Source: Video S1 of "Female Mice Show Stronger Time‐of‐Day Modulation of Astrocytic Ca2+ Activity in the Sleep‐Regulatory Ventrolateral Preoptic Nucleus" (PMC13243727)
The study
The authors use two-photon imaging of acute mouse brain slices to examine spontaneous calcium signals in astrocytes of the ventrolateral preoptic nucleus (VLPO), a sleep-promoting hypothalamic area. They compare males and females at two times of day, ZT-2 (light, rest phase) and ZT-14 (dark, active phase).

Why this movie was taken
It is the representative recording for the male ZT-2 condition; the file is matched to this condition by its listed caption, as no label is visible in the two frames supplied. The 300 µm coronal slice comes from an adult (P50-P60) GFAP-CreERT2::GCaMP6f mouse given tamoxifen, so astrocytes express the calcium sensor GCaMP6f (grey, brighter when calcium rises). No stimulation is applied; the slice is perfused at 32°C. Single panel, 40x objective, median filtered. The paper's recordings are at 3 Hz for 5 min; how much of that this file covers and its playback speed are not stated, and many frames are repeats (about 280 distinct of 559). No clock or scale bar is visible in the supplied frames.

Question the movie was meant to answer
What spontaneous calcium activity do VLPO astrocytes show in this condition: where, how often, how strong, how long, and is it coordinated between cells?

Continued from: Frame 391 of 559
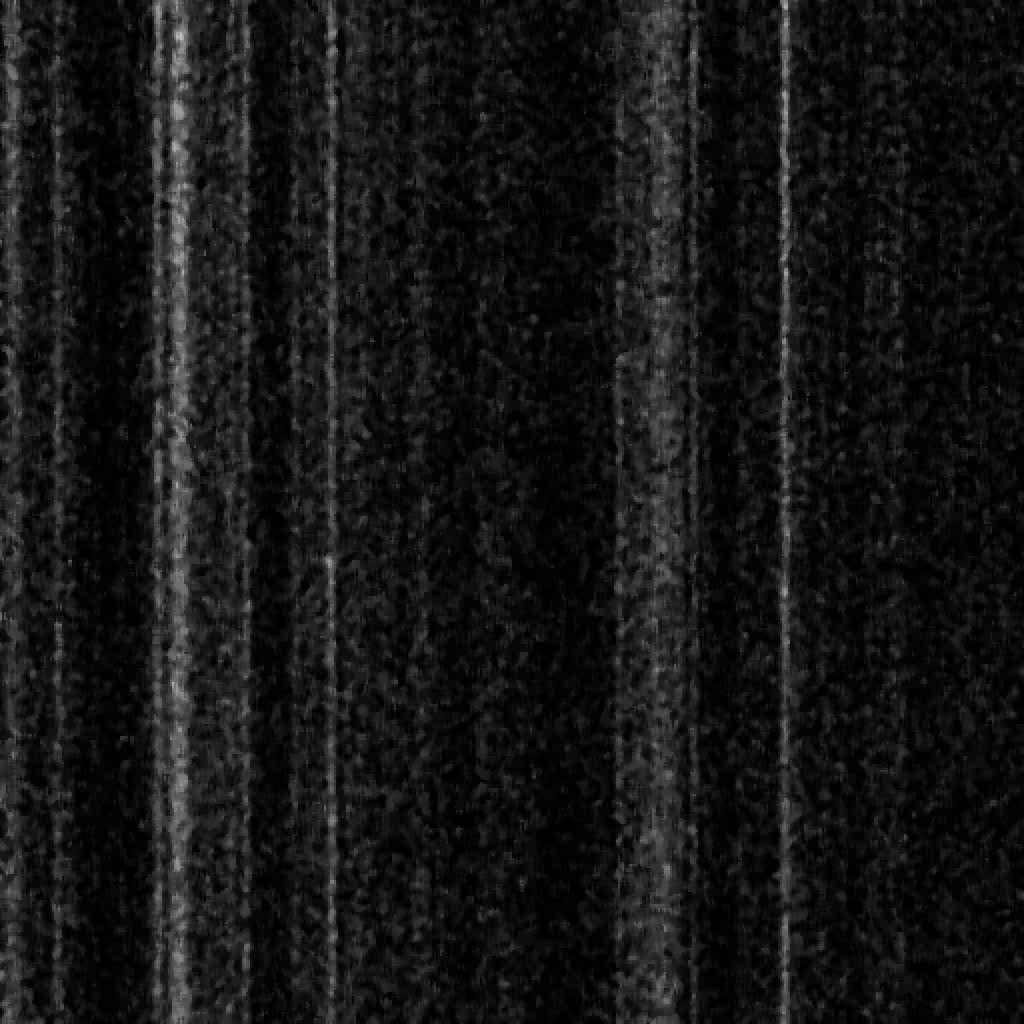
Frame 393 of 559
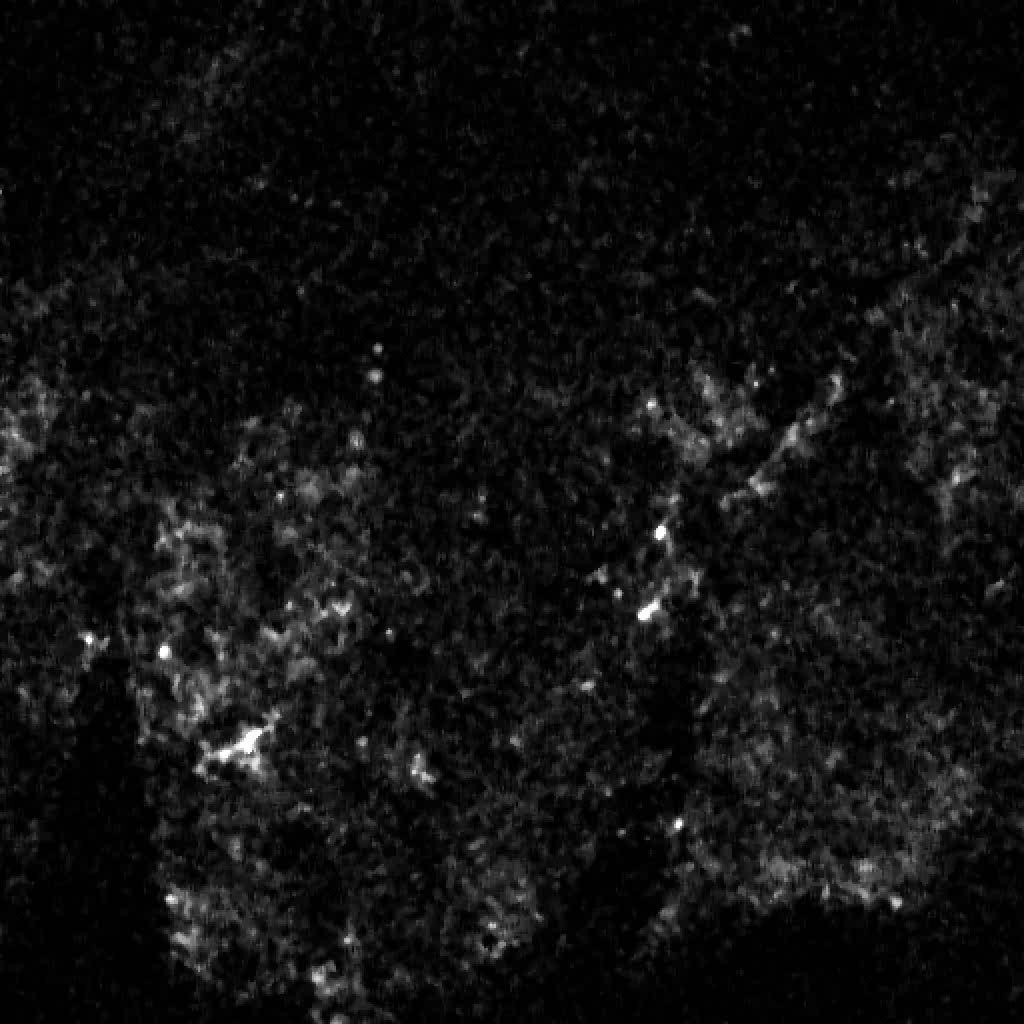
The stellate astrocyte compartment beside the left gap is still active once the image returns: GCaMP6f fills its stout body and tapering arms, about a quarter brighter than just before the break. Calcium has probably risen modestly again on top of the elevated level, by renewed store release or membrane entry, but the onset and direction of spread are hidden by the scan failure. The surrounding tissue, both gaps and the steady cluster are recognisable again and equally sharp, so the streaks marked neither cell loss nor a lasting network response.

The thin process beyond the triangular compartment is also still raised, while that compartment itself is dark. Activity remains confined to this neighbourhood, with no matching surge in the cluster or tissue near the right gap. Compact bright spots at the head of the right gap stand out as they did before the break, which fits steady signal rather than a new rise. The streaks change position before the picture recovers, so they cannot be followed as one set of structures or read as calcium kinetics.

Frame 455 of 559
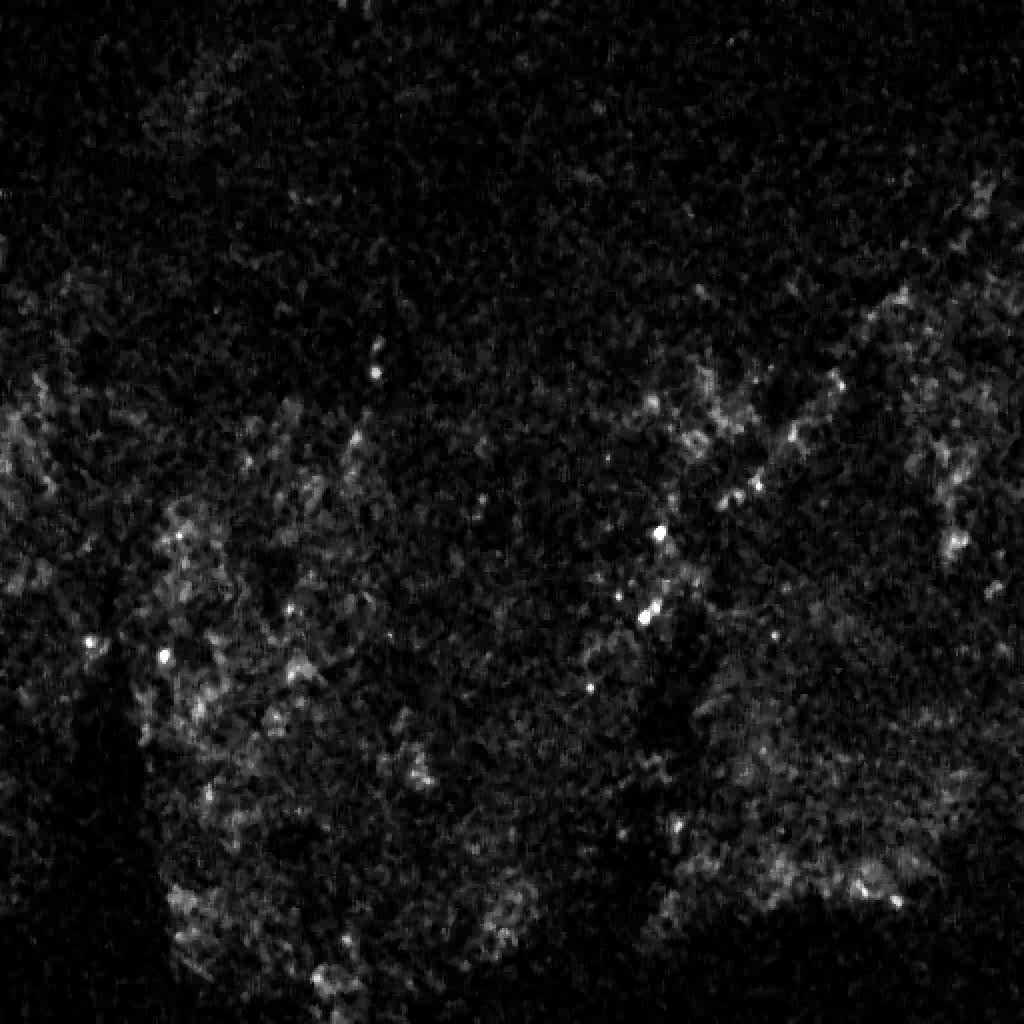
The stellate astrocyte compartment falls silent while calcium events appear at other sites, and the triangular compartment later fires again. The body dims over about ten frames, flares briefly once more near frame 408 and reaches background soon after, without another flare in this interval. Clearance has probably outpaced release, with partly emptied stores or desensitised IP3 receptors as possible reasons. Steady spots elsewhere keep their brightness, so general signal loss is unlikely. The thin process beyond the triangle outlasts the body and fades by about frame 430.

The triangular compartment, quiet since before the break, flares at about 441-447, its lower edge and a bead below it lighting first, then shrinks to a dim arch. The stellate body does not relight, so the triangle needs no flare there. The domain beside the steady cluster brightens modestly at about the same time, too weak an overlap to show coupling.

Processes at the near border of the right gap rise at about frame 404, stay up for some 15 frames and fall. The tiny site far above flashes three times, and a patch beyond the right gap brightens from about 430 and stays lit. Their staggered timing supports independent local signalling rather than a network wave.

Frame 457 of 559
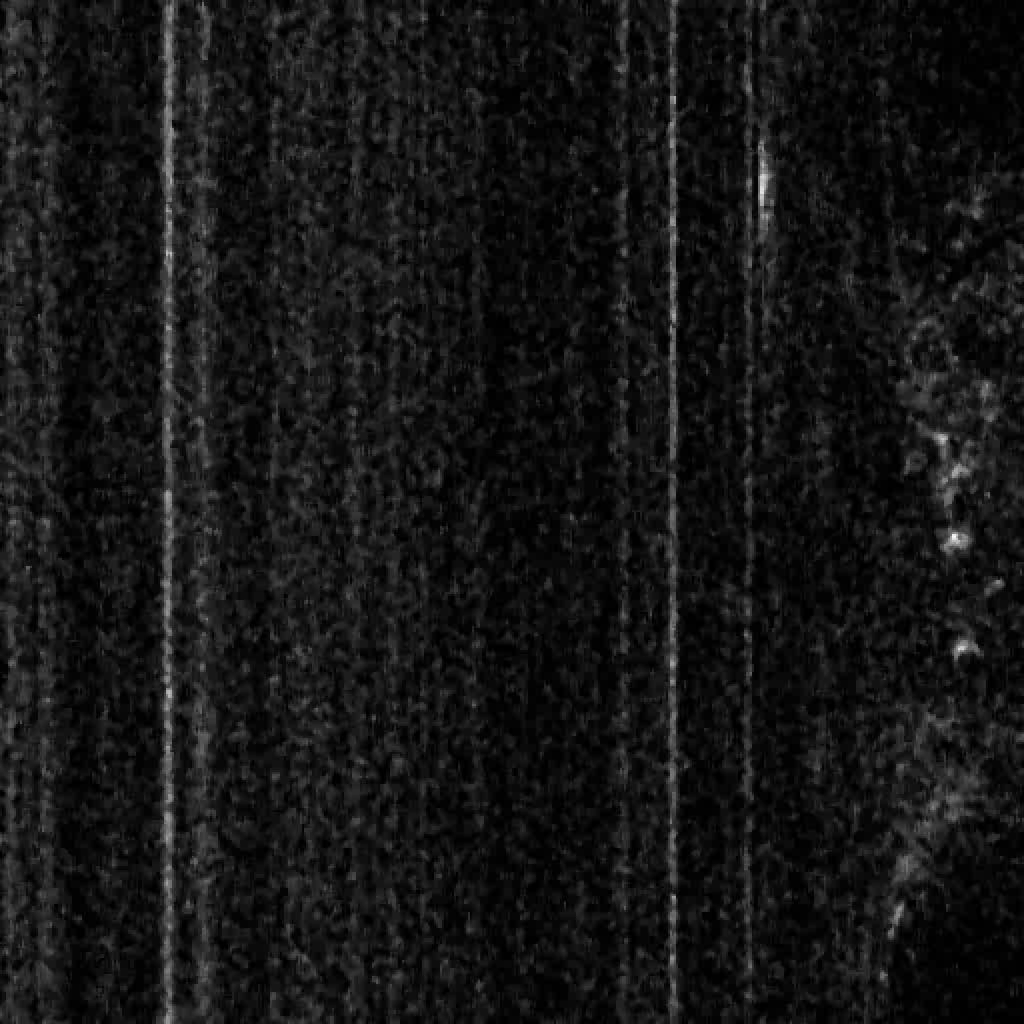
The astrocytes give no evidence of a network-wide response here, because scan failure interrupts the view again and replaces most of the tissue with streaks. The streaks change position between successive frames, so different lines of tissue were probably sampled. The triangular compartment's last flare had already cleared before the break, and its signal was only slightly up in the last clear frames; whether it or the stellate body fires now cannot be judged.

A strip of recognisable tissue reappears at the margin beyond the right gap. There the patch that brightened earlier is still lit in nearly the same place, which supports a sustained local calcium elevation rather than a brief flash. Just below it, a compact, crescent-like spot is bright where only a faint rise was present before the break. It could be a new microdomain event in another process or cell, but distortion as the scan recovers could also place it there. A clear later view is needed before counting it as an event or linking it to its neighbour.

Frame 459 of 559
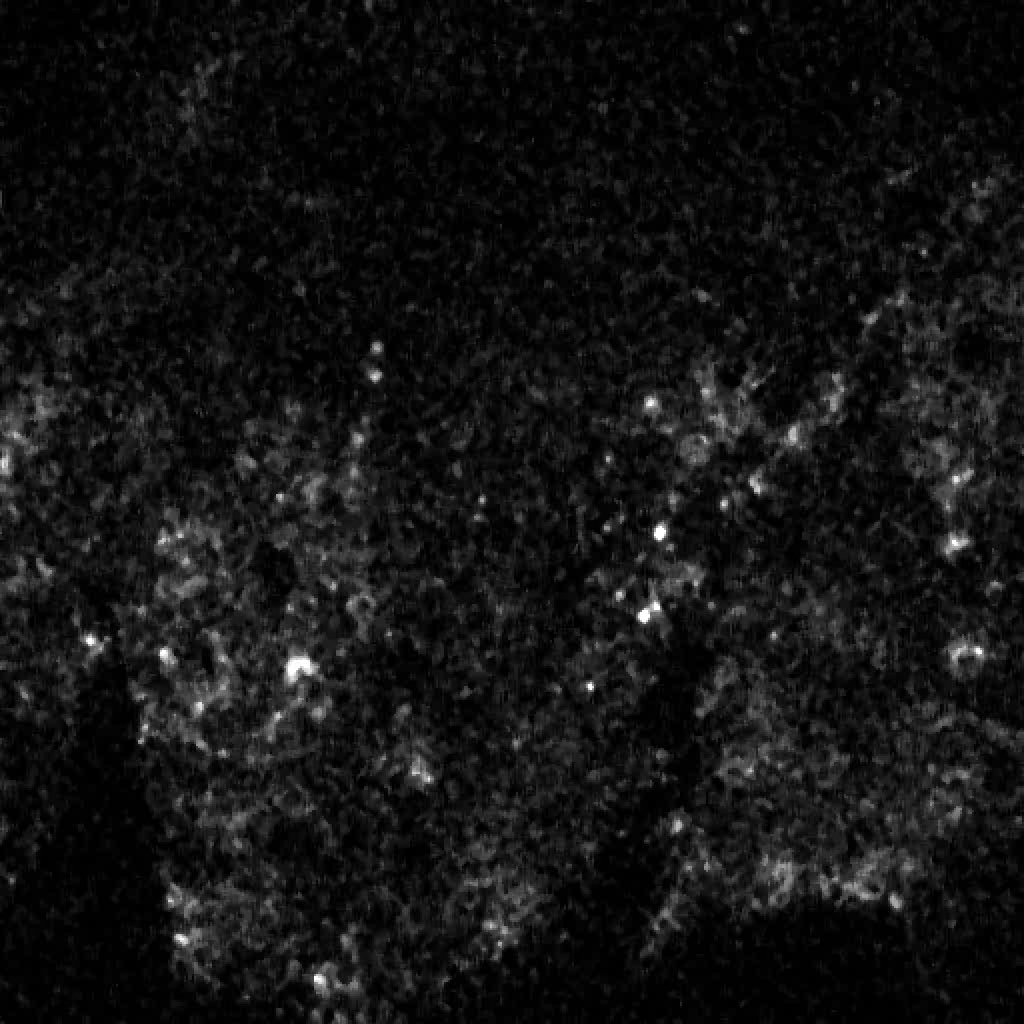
The VLPO astrocytes return to view with calcium still raised in a few compact sites rather than across whole territories or the network. The triangular compartment beside the left gap is again the brightest, now as an arch, with a short beaded process below it. It was only slightly raised in the last clear view, so it has flared again during or around the break, and its onset is hidden. It is already weaker in the second clear view. The stellate body stays dark, so this is again a flare of the triangle alone. The steady cluster farther from the gap is unchanged.

The crescent beyond the right gap holds its place and shape after recovery and brightens slightly, so scan distortion now looks unlikely. It is probably raised calcium in a thin rim of cytoplasm, beginning near the time of the break. Tissue detail matches the view before the break, so there is no sign that a focus shift brought it in. No wave is evident.

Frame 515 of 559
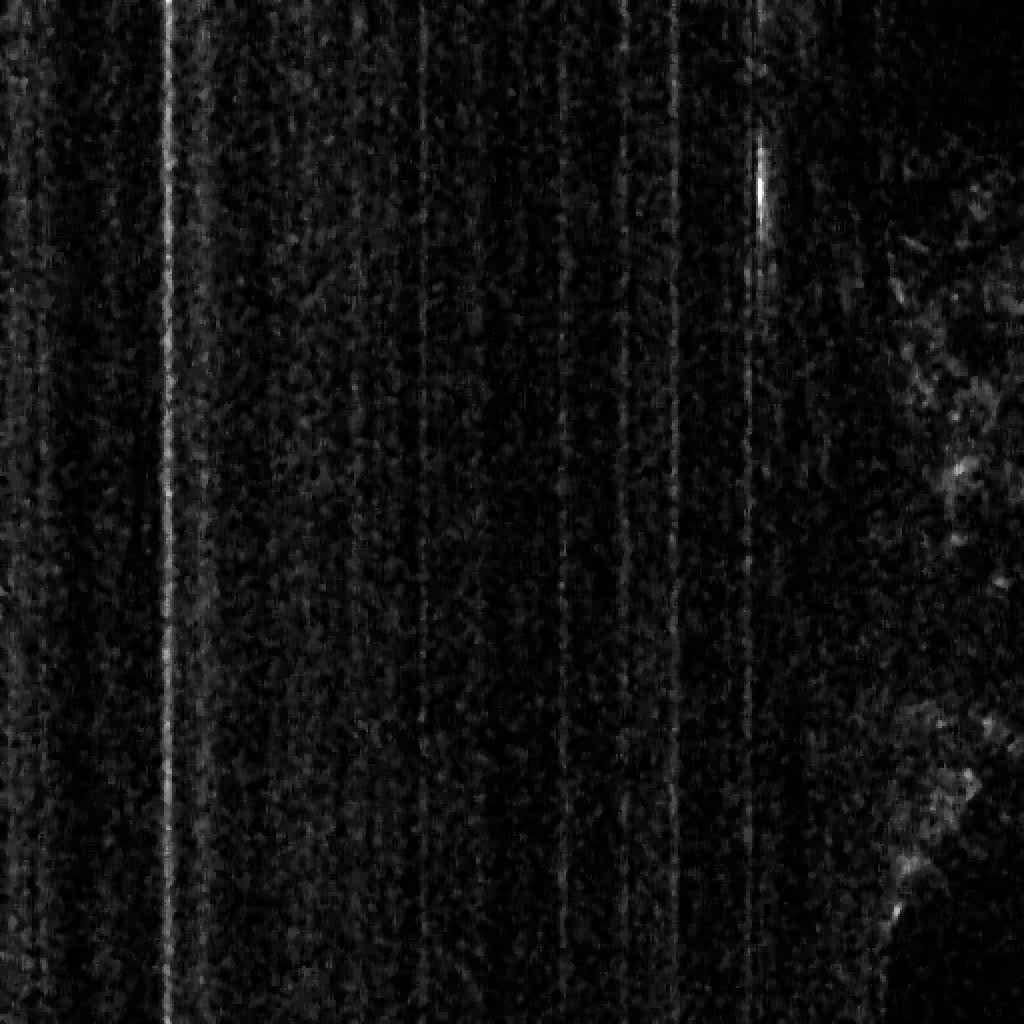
The triangular astrocyte compartment keeps firing at wide intervals, and for the first time the stellate one responds after it. The arch at the last note fades by about frame 462. The triangle flares strongly but briefly at 474, with a bead and strand below it lit at the same time. At about 481 the stellate compartment's arm toward the left gap lights as a curved strand, then clears. Calcium may have passed from the triangle to the arm, the reverse of the earlier spread, although the delay alone does not prove it. The triangle flares again from about 509 and is still raised at the last clear frames before the scan fails.

Processes nearer the left gap brighten near frame 498, when neither compartment flares, so they can act alone. The steady cluster stays lit without flaring, as expected of steady sensor signal. The crescent beyond the right gap decays by about frame 468 while structures around it stay in view, which makes it a transient calcium event; the patch above it fades more slowly. The tiny site far above flashes near 479.

No wave appears before the streaks, which say nothing about network activity.

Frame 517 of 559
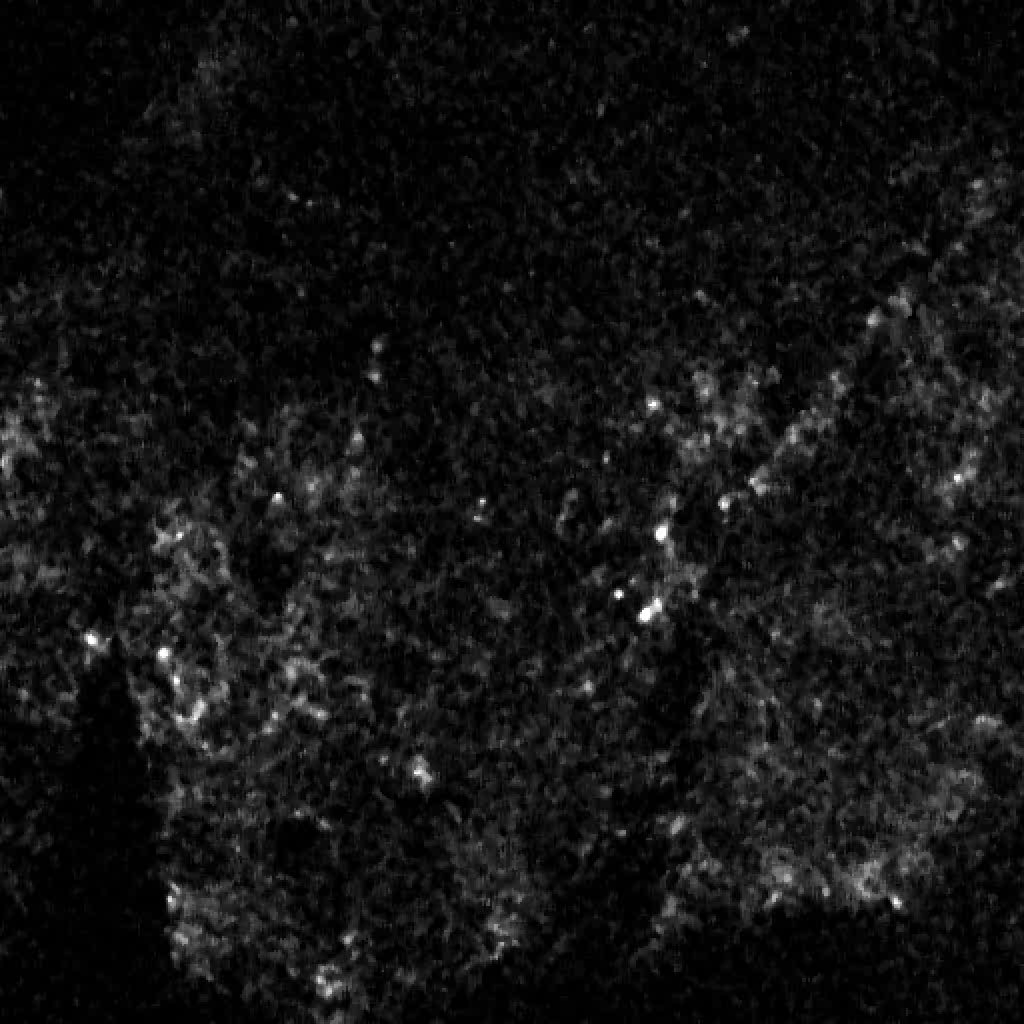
The VLPO astrocytes come back into view with no soma-wide flare and no network response. The triangular compartment, still bright just before the break, has fallen to a faint, irregular outline, so its flare decayed while the view was lost. The streaks hid no lasting change elsewhere: compact spots at the head of the right gap are still bright, and the steady cluster between the gaps is unchanged.

Beside the left gap, a short hooked chain of process segments is brighter and more continuous in the second clear view. It lies in the process domain curving around the dark, soma-sized gap, which has fluctuated throughout, so it may be another small local rise. Two noisy views cannot establish this, and only its later rise or decay would make it a calcium event.

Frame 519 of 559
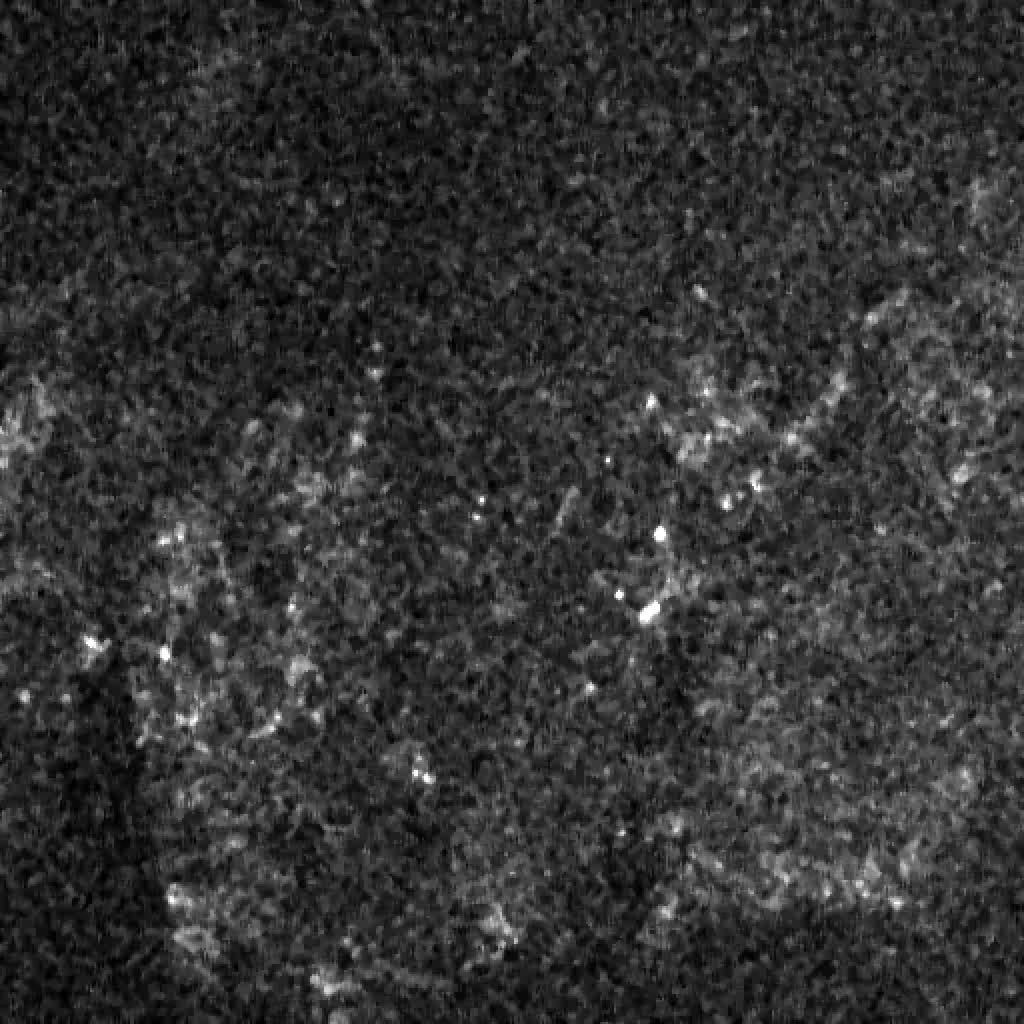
The astrocytes show no network-wide calcium rise, although the whole field brightens. The haze also fills both dark gaps, where little or no GCaMP6f signal was seen before, so it is most likely added background light or detector offset. A real wave would brighten cell bodies and branches above the gaps, yet the compact spots at the head of the right gap stay much the same.

Beside the left gap, the hooked chain breaks up: its upper spot persists, the bead beneath it fades and only fragments of the lower bend stay bright. This is too brief and uneven to confirm the suspected microdomain event, and the haze adds noise of its own. The triangular compartment is no brighter than in the last view once the haze is allowed for, and the steady cluster keeps its compact points. Weak process signals cannot be judged reliably here, but no soma-wide flare is evident.

